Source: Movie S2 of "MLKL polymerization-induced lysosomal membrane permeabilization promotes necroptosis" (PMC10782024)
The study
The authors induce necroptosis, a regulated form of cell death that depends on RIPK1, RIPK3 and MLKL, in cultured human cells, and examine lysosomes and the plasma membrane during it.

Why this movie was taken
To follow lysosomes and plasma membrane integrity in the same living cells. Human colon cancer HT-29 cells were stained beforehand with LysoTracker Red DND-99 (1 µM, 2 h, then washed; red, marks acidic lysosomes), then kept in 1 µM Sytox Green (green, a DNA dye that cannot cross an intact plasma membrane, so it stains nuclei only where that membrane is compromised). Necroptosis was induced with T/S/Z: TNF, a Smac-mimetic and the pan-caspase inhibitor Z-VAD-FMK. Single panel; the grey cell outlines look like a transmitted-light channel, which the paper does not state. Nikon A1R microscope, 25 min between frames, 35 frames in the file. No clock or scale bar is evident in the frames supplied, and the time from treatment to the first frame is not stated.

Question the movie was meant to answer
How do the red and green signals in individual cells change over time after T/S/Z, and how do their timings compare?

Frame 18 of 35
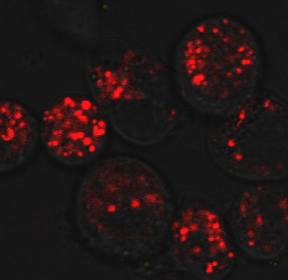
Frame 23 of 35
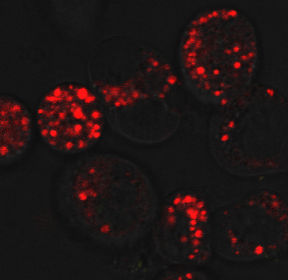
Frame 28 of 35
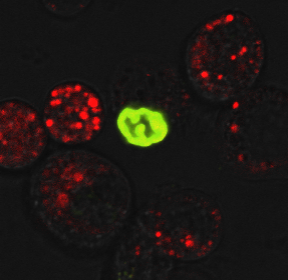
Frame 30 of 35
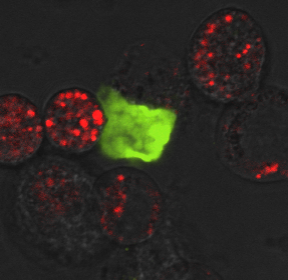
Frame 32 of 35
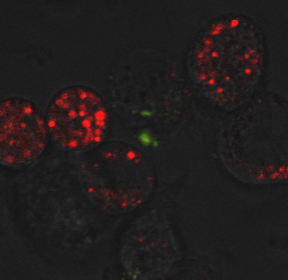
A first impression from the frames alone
Lysosomal dye falls in part before Sytox entry, then nearly all is lost in the rupture interval. Frames: the LysoTracker band thins and dims from frame 24 to 27 while the nucleus stays Sytox-free. By frame 28 the nucleus is intensely stained and almost no puncta remain. My notes put the pre-rupture fall at about half, against about 15% in the left-hand neighbour under the same illumination. Inference: lysosomes may start to fail before the plasma membrane, with a slow partial phase and an abrupt terminal phase. Dye loss alone cannot separate permeabilisation from loss of acidity, and this is one cell.

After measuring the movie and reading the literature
Lysosome dye fades partly before cell rupture
In the one cell of this movie whose surface membrane clearly broke, the lysosome dye fell by about half over the preceding 75 minutes while that membrane still kept a DNA dye out, and nearly all the rest vanished within the same 25-minute gap as the break, as the source paper's own figure already shows.

The decisive tests cannot be run: the movie is one optical plane, sampled every 25 minutes, with no pH-independent lysosomal cargo and no untreated cell. What follows rests on one dying cell, the only one in which Sytox clearly enters.

Necroptosis ends when the surface membrane fails. The question is whether lysosomes falter first. In the central cell, lysosome dye is level from frames 16 to 25, drops to 0.65 and 0.47 of its frame-24 level at frames 26 and 27, and is almost gone, 0.03, at frame 28. Perturbing the measured region gives 0.38-0.50 at frame 27. Nuclear Sytox is absent through frame 27 and intense at frame 28. The observation is confirmed.

Four other traced cells fell less over frames 24-27: 0.67, 0.83, 1.03 and 1.11. Bleaching alone therefore does not explain the drop, although the upper-right cell lost a third, and the left neighbour is partly saturated, so its loss is understated.

The strongest counter-evidence is the large lower cell. Its dye fell to 0.28 at frame 22 and rose to 1.44 at frame 29 with only a trace of nuclear green. Rotation, focus or re-acidification can thus move a single-plane sum by more than the fall at issue. Sharpness in the central cell was steady through frame 27, which argues against gross defocus but not against lysosomes leaving the plane.

The interpretation is partly supported. Partial dye loss before detectable Sytox is seen; its cause is not. In Movie S1, lysosomal dextran lost its puncta in four of four cell regions, but total green was largely kept in only two, so leak into the cytosol is supported in two and unresolved in two. None of those cells carried Sytox. The terminal loss may simply follow membrane failure, because the order within 25 minutes is unknown.

The record also shows a larger, earlier decline: frame 1 held nearly four times the frame-24 signal. The fall picked out by the first reader is a late step in a long, uneven loss.

The paper already reports this. Fig. 1b shows this cell and neighbour, its lower panels matching frames 27 and 28 by eye. The text describes puncta decreasing before rupture, and Fig. 1c gives the population curve. Two small corrections remain: puncta were not 'barely visible' in the last Sytox-free frame, and the no-bleaching neighbour does lose some dye. Both are qualifications to a published result, not a new finding.

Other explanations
1. Lysosomes leaving the single optical plane as the cell balloons and its band thins: about 30% as main cause of the f24-27 drop. For: lower cell swings 0.28 to 1.44 without strong Sytox (re-acidification is another reading of that swing). Against: stable outline and grey sharpness of the central cell in frames 24-27.
2. Bleaching or dye washout alone: about 5%. For: left and upper-right cells lose 17% and 33%. Against: far-left and lower cells lose nothing (1.03, 1.11), and the central cell was level for frames 16-25.
3. Membrane leak too small to show, starting before f28: about 5% as main cause, not excluded, because display scaling can hide weak Sytox.
4. Sytox signal hiding puncta at f28: rejected; the band lies outside the stained nucleus and is nearly dark.

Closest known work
Nearest, opened: PMC10782024 (the source): same claim, cell and frames. Left as new: only the numbers for one cell, namely that roughly 40-50% of the frame-24 signal remained in the last Sytox-free frame. The source cites an earlier report of lysosomal permeabilisation before rupture in mouse L929 cells (its ref. 20), which I did not identify or open. PMC11893596 (review, passages opened) restates MLKL-driven lysosomal permeabilisation. PMC11554480 appeared in a search, not opened; it lists Vanden Berghe 2010, also not opened.

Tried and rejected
Auto-tracked circles clipped the cell and gave 0.23 at f27; replaced by hand-placed regions and checked by 200 perturbations. My first Movie S1 totals included a clipped background floor and made total green look better conserved than it is; corrected in a check. The right-hand cell's box trace is uneven, with an abrupt step at f22-23, and was not used as a control. The lower cell has very faint patchy nuclear green from about f24 (mean 0.4-1.25), against 181 for the central nucleus at f28; not counted as rupture, but it means this cell is not a clean Sytox-negative control. Movie S3 has no membrane dye.

